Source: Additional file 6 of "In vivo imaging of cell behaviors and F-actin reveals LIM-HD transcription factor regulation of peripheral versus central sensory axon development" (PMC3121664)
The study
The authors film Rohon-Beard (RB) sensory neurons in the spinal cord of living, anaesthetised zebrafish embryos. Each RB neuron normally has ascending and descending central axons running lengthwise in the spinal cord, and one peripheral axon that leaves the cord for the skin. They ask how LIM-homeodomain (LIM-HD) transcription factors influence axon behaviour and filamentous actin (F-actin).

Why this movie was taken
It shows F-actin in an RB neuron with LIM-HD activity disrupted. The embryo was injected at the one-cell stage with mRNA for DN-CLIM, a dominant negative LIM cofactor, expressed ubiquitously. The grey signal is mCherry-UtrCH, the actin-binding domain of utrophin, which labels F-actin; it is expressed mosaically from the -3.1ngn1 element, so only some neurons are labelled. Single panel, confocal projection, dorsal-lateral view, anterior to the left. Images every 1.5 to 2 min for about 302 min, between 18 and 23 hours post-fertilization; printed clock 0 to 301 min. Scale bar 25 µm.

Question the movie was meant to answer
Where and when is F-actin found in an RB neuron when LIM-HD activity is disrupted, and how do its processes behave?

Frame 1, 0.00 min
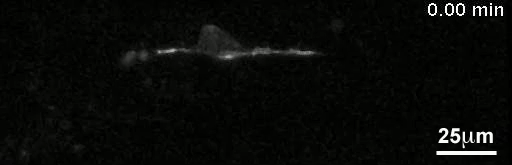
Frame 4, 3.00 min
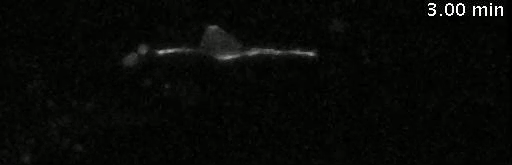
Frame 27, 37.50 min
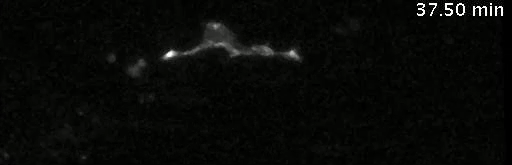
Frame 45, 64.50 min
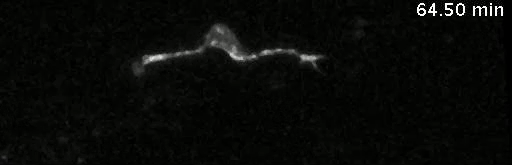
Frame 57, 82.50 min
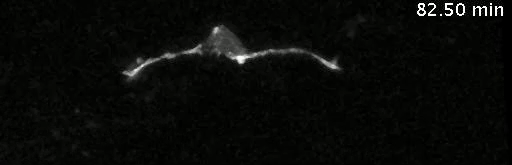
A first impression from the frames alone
F-actin keeps returning at the descending base and changes from flickering to persistent without yielding a peripheral axon. Up to about 200 min the patch at this base repeatedly forms, spreads, moves and disperses (bright at 13, 82, 109-127 and 145 min, for example). From about 201 min it is a compact spot or wedge present in essentially every sampled frame to 301 min. The ascending base never holds a matching lasting focus. Peripheral axons usually start near the soma on a central axon, so this may be an initiation site that matures its actin but does not stabilise a protrusion. The short spurs at 30, 82 and 267-269 min fit this. A contractile cortex at the axon hillock is the main alternative. The late change is inferred from brightness, and the view alters near 209 min, but the compact spot already exists at 201-205 min.

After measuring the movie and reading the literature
Lasting actin spot where no axon grows
In one filmed sensory nerve cell whose LIM-HD gene control was disrupted, an actin-rich spot beside the cell body came and went for about three hours, then settled in one place and stayed for nearly two more hours, to the end of the movie, without a skin-bound axon growing from it.

The mechanism cannot be tested here: there is one cell, no volume, microtubule or myosin marker, and the one other DN-CLIM F-actin movie does not repeat the finding.

A Rohon-Beard neuron normally sends two axons along the cord and one to the skin. This cell, with LIM-HD activity blocked, never makes the third by 301 min. The question is what actin does where it might start.

In this cell the observation holds. For three hours actin at the base of the descending axon varies widely relative to the soma (1.5-3.9x) and its brightest point wanders. It then parks about 10 um behind the soma centroid in 57 of 57 frames from 131 on (about 193-301 min), with spread 0.9 um and 2.3-3.4x soma. A search with no preset position finds this as the longest stationary stretch, also in raw image coordinates; the ascending side manages only 15-20 frames. Parking precedes the last display change. It is not brighter than early bursts, and one early bout lasts 40 min, so the change is in constancy and position.

What the focus is remains open. Its distance matches the paper's mean wild-type initiation site, 10.7 um, and in wild-type S3 a focus there precedes a neurite. Against this, the late focus hardly protrudes, forms a wedge along the soma-axon junction, and 10 um is also where the axon leaves the soma. The only clear spur is early (frames 20-23). A maturing hillock cortex is nearly as likely, and local thickness is not excluded.

Other movies limit the claim. The S7 DN-CLIM focus lasts about 80 min, but on a stub, and disappears on retraction. In S3 the descending base ends dim, though that cell is younger and has its peripheral axon. Stationary maxima also occur in S3 and S4 near the soma, at low contrast. No movie ties persistence to LIM-HD loss.

The paper already marks this focus in this cell (Figure 6A), says F-actin accumulates transiently where the axon would initiate, and infers that LIM-HD acts later. Its last panel is about movie 206 min. The next 95 min, with the spot still present, do not fit 'transient' for this cell, but they leave the paper's conclusion unchanged. Persistent basal actin before an axon, and long-lived stubs without microtubules, are known in other zebrafish spinal neurons. What is left as new is the lasting, parked focus in one neuron.

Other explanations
1. Maturing or contractile hillock cortex unrelated to initiation, about 38%. For: wedge shape, little protrusion, bright apical cap late (2.7x soma, though part of that rise coincides with the 139/140 change). Against: none at the ascending base; late S3 shows none, but it has made its peripheral axon and ends near 21 hpf. Soma outline steadying (7-frame overlap 0.71, 0.78, 0.84) was complete by 111-130, before parking, so it does not favour this rival clearly.
2. Local thickness, tilt or overlap raising UtrCH signal, about 14%. In membrane-label S4 the base reaches only 1.5-1.9x soma with no 10 um focus, but that is another cell and label. Neighbouring growth cone excluded as source: still far posterior at parking, later a separate line below.
3. Display, saturation or focus artefact, about 3%: parking precedes 139/140 and holds in image coordinates.
A late axon after 301 min cannot be excluded under any of these.

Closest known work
Nearest: PMC3121664 (opened), same cell and same interpretation, but says transient and shows nothing after about 206 min. Next: PMC9638849 (opened, passages): in zebrafish spinal neurons F-actin is persistently enriched baso-ventrally in 14/15 cells before the nascent axon, over 30 min before in 10/15; nocodazole-treated cells form F-actin-rich protrusions lasting 20-90 min. Same: long-lived focal actin before an axon, or without a completed one. Differs: projection neurons, microtubule loss instead of DN-CLIM, protrusion present. Left as new: one DN-CLIM Rohon-Beard focus that stays about 108 min, parked, with little protrusion. PMC9638849 cites Andersen and Halloran 2012 on Rohon-Beard centrosomes and F-actin; not found by search, not read. PMC4967436 and PMC7186529 (not opened): stable actin structures of the axon initial segment, relevant to the hillock rival.

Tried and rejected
Display change as cause: rejected. Soma-mask artefact: rejected by raw image coordinates. 'Brighter late': rejected. Pure early flicker: softened by the 40-min bout. Repeat in S7: failed. Stationarity alone as a signature: rejected, because S3 and S4 also give stationary maxima (44-72 frames) near the soma, at only 1.7-2.0x and with 0-20% of frames above 2.3x; only stationarity plus contrast at about 10 um is particular to this cell. Hillock rival by soma steadying: inconclusive. S5 viewed but not measured.

